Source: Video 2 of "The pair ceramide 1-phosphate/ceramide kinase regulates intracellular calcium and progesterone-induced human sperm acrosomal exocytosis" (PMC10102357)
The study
The authors add C1P to live human sperm from healthy donors and ask what it does to intracellular calcium and to acrosomal exocytosis, the release of the secretory granule in the sperm head.

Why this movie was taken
It is a single-cell calcium recording. Capacitated sperm were loaded with the calcium dye Fluo-3 AM (2 µM), fixed in place on poly-L-lysine-coated coverslips in medium with 2 mM CaCl2, and filmed by widefield fluorescence before and after 10 µM C1P was added. One panel, one cell. Pseudocolour runs from black (low calcium) to red (high). The clock runs from 0 to 275 s, at about 2 frames per second; a "C1P" label is printed in the last frame. The paper's stills mark head and midpiece, but the frames seen here do not. No scale bar.

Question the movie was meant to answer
Does intracellular calcium change in a single sperm when C1P is added, and if so when, where and for how long?

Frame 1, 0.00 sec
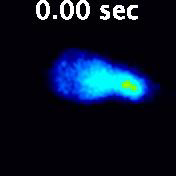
This is a single capacitated human sperm at rest, with free calcium reported by Fluo-3. Its broad, flattened head holds the condensed nucleus, capped at the front by the acrosome, a single secretory granule that also stores calcium. Behind it, the neck houses another store, the redundant nuclear envelope, and the midpiece wraps the base of the flagellum in mitochondria. Other work shows that pumps and exchangers keep cytosolic calcium near 100 nM against millimolar levels outside. Entry through channels such as CatSper in the flagellum, or release from the stores, raises it to drive hyperactivated beating or acrosomal exocytosis. The experiment asks whether C1P triggers such a rise, and in which compartment it begins.

At time zero the cell, not yet given C1P as far as the frame shows, already has an uneven signal. Fluo-3 is weakest over the front of the broad end, presumably the acrosomal region, stronger toward the rear of the head, and peaks in a small patch in the narrower part, probably the neck and midpiece. That patch could reflect higher resting calcium near the stores and mitochondria, but Fluo-3 is not ratiometric, so trapped dye or a thicker cell there would look the same. Changes from this baseline will therefore be more informative than the pattern itself.

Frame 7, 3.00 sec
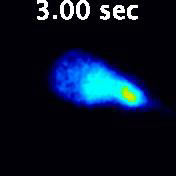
The sperm is alive and its flagellum is probably beating, while cytosolic calcium shows no sustained change. The head stays tethered to the poly-L-lysine, but the neck and midpiece swing sideways and furthest at 2.5 s, then partly return by 3.0 s, with the rear of the head pivoting along with them. Dynein motors sliding the axonemal microtubules, fuelled by ATP, would produce this push against the anchored head. Human sperm usually beat many times per second, so two frames per second cannot reveal the true rhythm.

Fluo-3 in the neck and midpiece flickers: it is higher at 1.0 s, lower at 1.5 s and highest at 2.5 s. It is strongest when the proximal flagellum is also most visible, which suggests that the beating tilts this region in and out of focus. Small, fast calcium fluctuations there cannot be excluded. The head signal holds nearly steady, so a C1P response would have to outlast and exceed this motion-linked flicker.

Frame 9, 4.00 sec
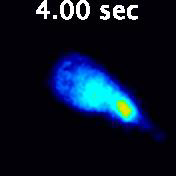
The flagellum is still turning the tethered sperm, and the cell shows no calcium rise that can be separated from this movement. From 3.0 to 4.0 s the neck and midpiece keep swinging to one side, by about 10° in all, and the head's long axis turns with them, while the front of the head moves much less. The anchorage therefore seems to act as a loose pivot, probably toward the front, so that axonemal force reaches the whole head through the stiff neck.

Fluo-3 in the neck and midpiece climbs modestly by 3.5 s and stays about there at 4.0 s, again as more of the proximal flagellum comes into view. Over the same second the stronger signal in the rear of the head stays within its usual flicker, so the change is confined to the region that moves most. This fits tilt through focus better than a cell-wide calcium rise, though a small local rise near the neck store or mitochondria remains possible. No calcium wave spreads into the head.

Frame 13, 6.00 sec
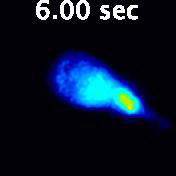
The sperm keeps beating against its tether while its cytosolic calcium stays near baseline. The neck and midpiece swing back at 4.5 s, return most of the way by 5.0 s, reverse again at 5.5 s and edge back by 6.0 s. The one-way turn up to 4.0 s was therefore part of a to-and-fro motion, as expected if dyneins on opposite sides of the axoneme take turns bending the flagellum.

The midpiece Fluo-3 peak follows these swings, falling at 4.5 and 5.5 s and recovering at 5.0 s and partly at 6.0 s, so the small rise up to 4.0 s did not last. This favours tilt through focus over a local calcium rise, although brief calcium fluctuations linked to the beat remain possible. In other work, agonists such as progesterone raise sperm calcium for tens of seconds or longer. Here the head gradient persists, with no spread of calcium toward the acrosomal region.

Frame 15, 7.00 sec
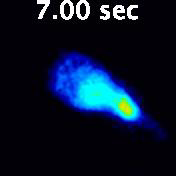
The sperm goes on beating against its tether without any clear departure from resting calcium. The neck and midpiece swing one way by 6.5 s and well past their starting position the other way by 7.0 s, turning the head with them, so dynein-driven bending is still strong enough to rotate the whole cell about its loose anchorage.

This time midpiece Fluo-3 stays about level through the full sideways swing. Sideways position alone therefore does not set the signal. The earlier dips more likely came from out-of-plane tilt, which would fit the three-dimensional beat known for human sperm, although brief calcium changes remain possible.

The rear of the head shows a marginally higher spot at 7.0 s. In one frame, during a turn, it is within the flicker; calcium spreading forward from the neck store should persist and widen. The acrosomal region stays low.

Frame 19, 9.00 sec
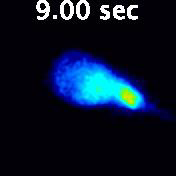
The tethered sperm keeps beating with its calcium near the resting level, and nothing yet marks a response to C1P. The neck and midpiece swing one way at 7.5 s, back at 8.0 s and over again by 8.5 to 9.0 s, carrying the rear of the head with them. The flagellar motor therefore still has ATP and the cell remains viable, which matters for judging any later calcium rise.

Midpiece Fluo-3 dips slightly at 7.5 s, peaks at 8.0 s and ends close to its 7.0 s level, so no net calcium has built up there.

The slightly higher spot in the rear of the head was not confined to one frame, as it had seemed: it is faint at 7.5 s, clear at 8.0 s, lost at 8.5 s and faint again at 9.0 s. It keeps to the same part of the head without widening, so it is probably a thicker or dye-rich region near the display threshold, though a weak local calcium fluctuation is possible. The acrosomal region stays low.

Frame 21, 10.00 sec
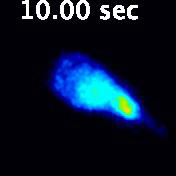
The sperm is still at its resting calcium level, and its flagellum keeps turning the cell about the loose tether. The neck and midpiece swing to the same side at both 9.5 and 10.0 s, the faint proximal flagellum goes with them, and the rear of the head follows while its front moves least. At this sampling rate, that steady-looking turn could hide several beats.

Midpiece Fluo-3 rises slightly at 9.5 s and falls back by 10.0 s, so neither the neck store nor channel entry has produced a lasting rise there. The weak spot in the rear of the head now persists through all three frames and turns with the head, so it belongs to the cell and is not just random noise. It is a little more diffuse at 10.0 s but hardly stronger, which still favours thickness or trapped dye over calcium spreading forward. The acrosomal region stays low.

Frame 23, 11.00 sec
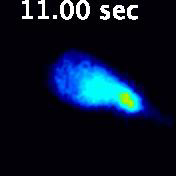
The sperm stays at resting calcium, and its beating flagellum is still rotating it about the tether. The neck and midpiece move a little one way by 10.5 s, then swing further the other way by 11.0 s. The proximal flagellum and the rear of the head follow, so opposing axonemal bends are still turning the whole cell.

Midpiece Fluo-3 is nearly unchanged at 10.5 s and slightly lower at 11.0 s. The weak spot in the rear of the head sharpens a little at 10.5 s and is gone at 11.0 s, in the same frame that the midpiece signal drops and the flagellum fades. A shared loss on the return swing points to the cell tilting through focus, and weakens the case for calcium building up in the head. A brief, small calcium fall in both regions would look alike. The acrosomal region stays low, with no sign of a C1P response.

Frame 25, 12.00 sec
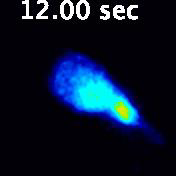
The sperm keeps beating at resting calcium, and its flagellum swings the cell back about the tether. The neck and midpiece move steadily to the opposite side through 11.5 and 12.0 s, carrying the proximal flagellum and the rear of the head, while the front of the head shifts least.

The signals that dropped together at 11.0 s recover on this return swing. The weak spot in the rear of the head is back at 11.5 s and fainter and more diffuse at 12.0 s, and midpiece Fluo-3 climbs a little by 12.0 s as the flagellum shows more clearly. This reversal supports tilt through focus rather than a real calcium fall at 11.0 s, though small calcium fluctuations tied to the beat would look similar. The midpiece rise stays within the earlier flicker, and calcium does not spread into the acrosomal region, which remains low, so no C1P response is evident.

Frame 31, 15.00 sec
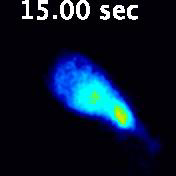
The sperm stays near resting calcium while its flagellum turns it more gently about the tether. After a slight swing one way at 12.5 s, the neck and midpiece drift mostly the other way through 15.0 s, and the rear of the head and proximal flagellum follow. Sampled twice a second, this slow turn is probably the net result of many faster beats.

The weak Fluo-3 spot in the rear of the head now lasts through every frame, its longest run so far. It broadens at 13.5 s, then ends compact and slightly stronger at 15.0 s. A small local calcium rise therefore deserves watching, but midpiece Fluo-3 stays about level and the acrosomal region remains low, so calcium is not visibly spreading from the neck store. A steadier tilt holding a thick or dye-rich part of the head in focus would explain the persistence equally well. No clear C1P response is evident.

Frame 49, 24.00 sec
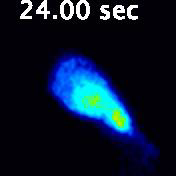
The sperm may be starting a small calcium rise in the rear of its head, though it is not yet a clear C1P response. The Fluo-3 spot there never disappears over these nine seconds. It varies from frame to frame but grows gradually, to between two and three times its 15 s area by 24.0 s, with stronger points at 22.5 and 24.0 s, and ends ragged and faintly extended toward the neck. The persistence and widening expected of a real rise are therefore partly met, which weakens the earlier preference for a fixed thick or dye-rich region.

Midpiece Fluo-3 stays about level and the acrosomal region low, so nothing suggests a large release from the neck store or a wave moving forward. A slight leak from that store or weak channel entry is possible. The swinging has died down to about 1° between frames, and the cell turns slowly one way by about 5° while the proximal flagellum still changes shape. A slow tilt that brings the rear of the head into focus therefore remains the main alternative.

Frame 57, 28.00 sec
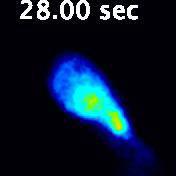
The sperm lets the Fluo-3 signal in the rear of its head go on creeping up, but no calcium wave starts. The spot lasts through all four seconds and changes shape from moment to moment, and on average it ends about 40% larger than around 24.0 s. A small rise slightly outpacing pumps and exchangers would look like this, as would a thick or dye-rich region turning slowly into focus. Two other sperm from the same study, filmed under the same conditions, lose a little signal before C1P. This cell's gain is therefore its own and not a general drift of dye or lamp.

Midpiece Fluo-3 peaks at 24.5 s, falls back, and ends only slightly above its 24.0 s level. Weak points appear toward the neck at 24.5 and 27.5 s, and the midpiece signal reaches a little forward at 28.0 s. These links come and go, so they do not establish release from the neck store. The acrosomal region stays low. The cell no longer swings to and fro; it turns a few degrees one way with jitter of about 1° or less. The blurred proximal flagellum may still be beating too fast for this frame rate. No clear C1P response is evident.

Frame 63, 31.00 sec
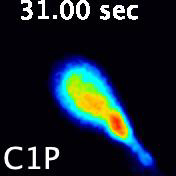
The sperm now raises its cytosolic calcium sharply, within about half a second of the C1P label appearing at 30.0 s. Up to 30.0 s only the slow creep in the rear of the head continues. By 30.5 s Fluo-3 jumps together in the midpiece and the rear of the head, each more than halfway to its 31.0 s level on the display scale. A bridge joins them through the neck, while the front half has covered only about a third of its rise. By 31.0 s the midpiece peaks well above all earlier flicker, and high signal reaches the front half of the head, further along one side, while the front rim stays low.

This order suggests calcium moving forward from the neck and midpiece, but two frames per second cannot place the origin. In other work on human sperm, progesterone-evoked rises occur simultaneously in midpiece and posterior head/neck (PMC4487447). Channel entry, release from the neck store, or both could drive the jump. The cell also turns about 4° and its proximal flagellum sharpens, so focus or posture shifted as C1P went in. The two other filmed sperm jump in the same second, although in one of them the flagellum blurs instead. That favours a real calcium rise with a focus component added. The small rise flagged at 24.0 s came before C1P, so it was not part of this response.

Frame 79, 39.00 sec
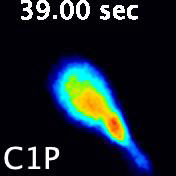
The sperm keeps its calcium raised for the eight seconds after the C1P jump, and a fast upstroke, complete by 31.0 s, gives way to a plateau. Fluo-3 in the front half gains only a little through 35.5 s. The midpiece stays highest and joined to the head through the neck, easing slightly from its first peak. No second wave follows.

Between 36.0 and 36.5 s the front-half and proximal-flagellum signals drop by about a tenth in one frame, the midpiece dips slightly and the rear of the head does not, while the cell shifts sideways. The two other filmed sperm also dim at that frame, so a focus or illumination disturbance explains this step better than pumps beginning to win. The rear of the head then creeps upward through 39.0 s, so entry or store release probably still supplies it.

The cell also stops swinging: turning between frames falls to about 0.2°, from about 7° early in the recording. The flagellum may have stiffened or stuck down, or the raised calcium may have changed its beat; these frames cannot tell. Calcium staying far above the earlier flicker makes a passing disturbance from adding C1P less likely, though a lasting focus shift could contribute. The front rim stays lowest, and acrosomal release cannot be judged.

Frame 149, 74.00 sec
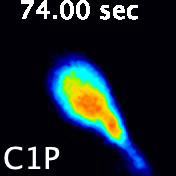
The sperm sustains its calcium rise for more than 40 s after C1P, and the balance shifts slowly from midpiece to head. Fluo-3 in the rear of the head keeps climbing, forms a clear high core by 50.5 s and slows from about 56 s, with small fluctuations up to 74 s. The midpiece eases steadily over the same time, and the head core overtakes it at about 58 to 60 s. The raised signal also strengthens modestly toward the front along one side, while the front rim stays lowest.

Continued entry or store release, with calcium spreading forward through the neck, could sustain this head rise, while mitochondria and pumps may trim the midpiece. The cell now hardly moves, turning only about 0.2° between frames, so beating no longer modulates the signal. Slow focus drift could still produce opposite shifts in head and midpiece. A second, larger rise follows the jump in one of the other filmed sperm and none in the other, so a late climb is probably a property of the individual cell. Acrosomal exocytosis cannot be judged from Fluo-3.

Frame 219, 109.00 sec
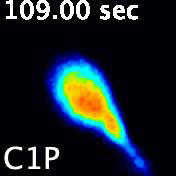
The sperm holds a high calcium plateau 79 s after C1P, with the rear of the head now clearly its highest region. Fluo-3 in the rear core strengthens a little further to about 100 s and then stays near that level. The midpiece peak drifts down throughout. Continued entry or store release feeding the head, with stronger local clearance in the midpiece, would give this pattern.

The front half holds or dips slightly until 93 s, then brightens and broadens, reaching furthest forward late in the interval. It looks like calcium creeping forward, perhaps with a contribution from the acrosome. Much of the gain, however, comes in small abrupt steps near 94 s and between about 105 and 106.5 s. One of the other filmed sperm brightens slightly at the same clock times, and this cell shifts aside for one frame at 104.5 s. Small focus or illumination changes therefore probably account for part of it, and a slow forward calcium movement is not established. The front rim stays lowest, and no abrupt loss marks acrosomal release.

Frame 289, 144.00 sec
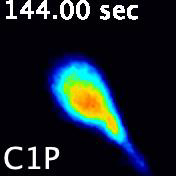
The sperm has passed the height of its calcium response and is now lowering calcium slowly, though it stays far above its level before C1P. Fluo-3 in the rear of the head keeps its broad maximum until about 115 s. From about 120 s this core weakens gradually, the raised signal retreats from the front half through 144 s, and the midpiece dims and narrows slightly.

The decline touches head, midpiece and proximal flagellum together, with the head core and midpiece falling in nearly constant ratio. It could mean that calcium pumps and exchangers now slightly outpace entry and store release, as channels inactivate or stores run down. Bleaching or dye leakage would also dim both in proportion. The other filmed sperm lose roughly 0.2 to 0.3% of their display signal per second even before C1P, against about 0.4% per second here, so dye loss could supply much of this fall. The loss is too slow and widespread to be read as acrosomal release, and the rear of the head remains the highest region.

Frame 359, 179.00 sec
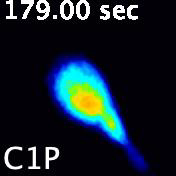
The sperm keeps lowering its calcium slowly, and from about 160 s the midpiece and neck fade faster than the head. Fluo-3 in the core at the rear of the head weakens gradually through 179 s. The midpiece loses more, and from about 161 s the strong bridge through the neck thins to a weaker link. The proximal flagellum dims most of all. The head stays well above its level before C1P, almost 150 s after the response began, but the midpiece drops back to about its starting signal by 170 to 175 s.

Bleaching alone should dim head and midpiece in similar proportion, as they did up to about 150 s. The midpiece's larger loss now suggests stronger local clearance by mitochondria and membrane pumps, or a neck store that is running down. The other two filmed sperm also end with the head above the midpiece, so this is not a quirk of one cell. A focus drift along the tail could exaggerate it. Entry or store release probably still partly supports the head. Signal in the front half fluctuates but retreats overall, with no abrupt loss that would suggest a separate acrosomal event.

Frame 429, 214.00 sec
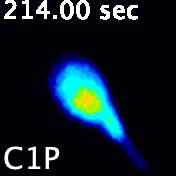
The sperm's calcium signal goes on falling in every compartment, with the midpiece still ahead of the head. The Fluo-3 core at the rear of the head weakens and shrinks steadily through the interval, its brightest area roughly halving, as its forward extension withdraws. The link through the neck thins, flickers around 200 s and is largely lost later on, leaving a small midpiece peak that has shrunk to a faint point by 214 s. The head still stays above its level before C1P, about three minutes after the response began, while the midpiece is now clearly below its own.

Entry and store release are probably waning while calcium pumps and exchangers continue to extrude or re-sequester calcium. In other work, PMCA4 is the main calcium export pump of mouse sperm (PMC3828235), and SPCA1 sits mainly at the human sperm neck, where it could refill the store (PMC4497595). Such pumps could explain the midpiece's lead. They cannot easily push the signal far below rest, so bleaching or dye leakage now very probably contributes. The cell's position hardly changes, so tilt is a weaker explanation, though focus drift remains possible.

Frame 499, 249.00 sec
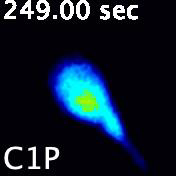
The sperm's calcium signal is still falling, and the head has lost most of what C1P added, about 220 s after the response began. The Fluo-3 core at the rear of the head shrinks and weakens step by step, leaving a small, moderate patch by 249 s. The front of the head dims too, first along one side at 220 s and then more broadly from 231.5 s. Waning entry and store release, with pumps and exchangers still working, would produce this slow decline.

The midpiece loses its last small peak by about 225 s and then fades only slowly. It was the highest region at rest, and it is now at roughly two thirds of its signal before C1P on the display scale. Calcium clearance alone hardly explains such an undershoot, so bleaching or dye leakage, perhaps with focus drift, very probably contributes. The other two filmed sperm also end with midpieces well below their starting signal. Full calcium recovery therefore cannot be read from the head's return toward baseline. The front dims gradually, with no abrupt loss that would mark acrosomal release.

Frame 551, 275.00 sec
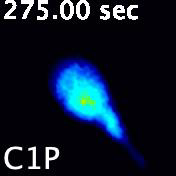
The sperm carries its slow decline in calcium signal to the end of the recording, about 245 s after the response began, without levelling off or starting a second rise. The Fluo-3 core in the rear of the head fluctuates but shrinks overall to a few weak points by 275 s. The rear of the head falls back through its level just before C1P at about 255 s. The front half ends close to where it began, and the midpiece and proximal flagellum end well below their level before C1P.

Pumps and exchangers probably continue to outpace waning entry and store release. Dye loss must be weighed against this: the two other filmed sperm lose signal before C1P and also decline steadily to the end, one of them to well under half its starting signal. Calcium recovery may therefore look more complete than it is.

In this one cell, calcium thus rises within a second of C1P in the midpiece and rear head, builds in the head to a broad maximum at about 100 to 115 s, then appears to fall over minutes. Channel entry and store release cannot be separated here, and no abrupt loss marks acrosomal exocytosis.

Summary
A capacitated sperm keeps cytosolic calcium low with pumps and exchangers, and can raise it through flagellar channels or stores in the neck and acrosome (PMC4497595). From 0 to about 12 s this tethered cell swings by flagellar beating, while Fluo-3 flickers mostly with tilt and is highest in the midpiece. Swinging then dies down, and a small signal in the rear of the head grows slowly up to C1P. The C1P label appears at 30.0 s. By 30.5 s calcium jumps in the midpiece, neck and rear head; by 31.0 s it reaches the front half, the upstroke is complete and the cell soon stops moving. The rear head climbs further from about 37 s, overtakes the midpiece near 60 s and stays at a broad maximum from about 100 to 115 s. Small steps at 36.5, 94 and 105 to 106.5 s are shared with other filmed sperm, so they are probably focus or lamp changes. The signal then declines, the midpiece faster from about 160 s. By 275 s the head retains only a few weak points and the midpiece is far below its starting signal. Waning entry and release against continuing clearance would explain this, but dye loss very probably contributes.

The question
Partly. In this cell calcium clearly appears to rise after C1P: only a slow creep precedes 30.0 s, then the signal jumps at 30.5 s and far exceeds earlier flicker by 31.0 s. It involves midpiece, neck and head, with the front rim lowest, and stays high for minutes in the head. The two other sperm filmed with C1P jump in the same second, which supports a common response. Focus also shifts at that moment, but the rise appears whether the flagellum sharpens or blurs. Two frames per second cannot show where it begins. Its duration is uncertain: the midpiece is back at its starting signal by about 173 s and the rear head by about 255 s, but bleaching or leakage may mimic recovery. Without a vehicle control, C1P cannot be separated from its addition. Channel entry, store release and acrosomal exocytosis are not resolved.

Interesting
First, the highest signal passes from midpiece to head near 60 s, and the midpiece ends far below rest. The other two cells show the same handover later, near 100 s. It could mean faster local clearance or sustained supply to the head; the handover is fairly certain, its cause is not. A ratiometric dye, with PMCA or mitochondrial uptake blocked, would test it.

Second, the rear head keeps gaining for a minute after the jump. Another cell shows a stronger second rise and the third none, so a late phase may vary between cells, as store release or store-operated entry might. Confidence is moderate, because focus may drift. Repeating this without external calcium, with a focus marker, would help. Apparent forward creep after 94 s is much less secure.

Third, swinging subsides before C1P while rear-head signal grows, and movement all but stops after it. The cell may be sticking down, tilting into focus, or changing its beat as calcium rises. The loss of swinging is measured, but a link with calcium is a guess. High-speed imaging of beat and calcium with a reference dye, including vehicle-treated cells, would separate these.

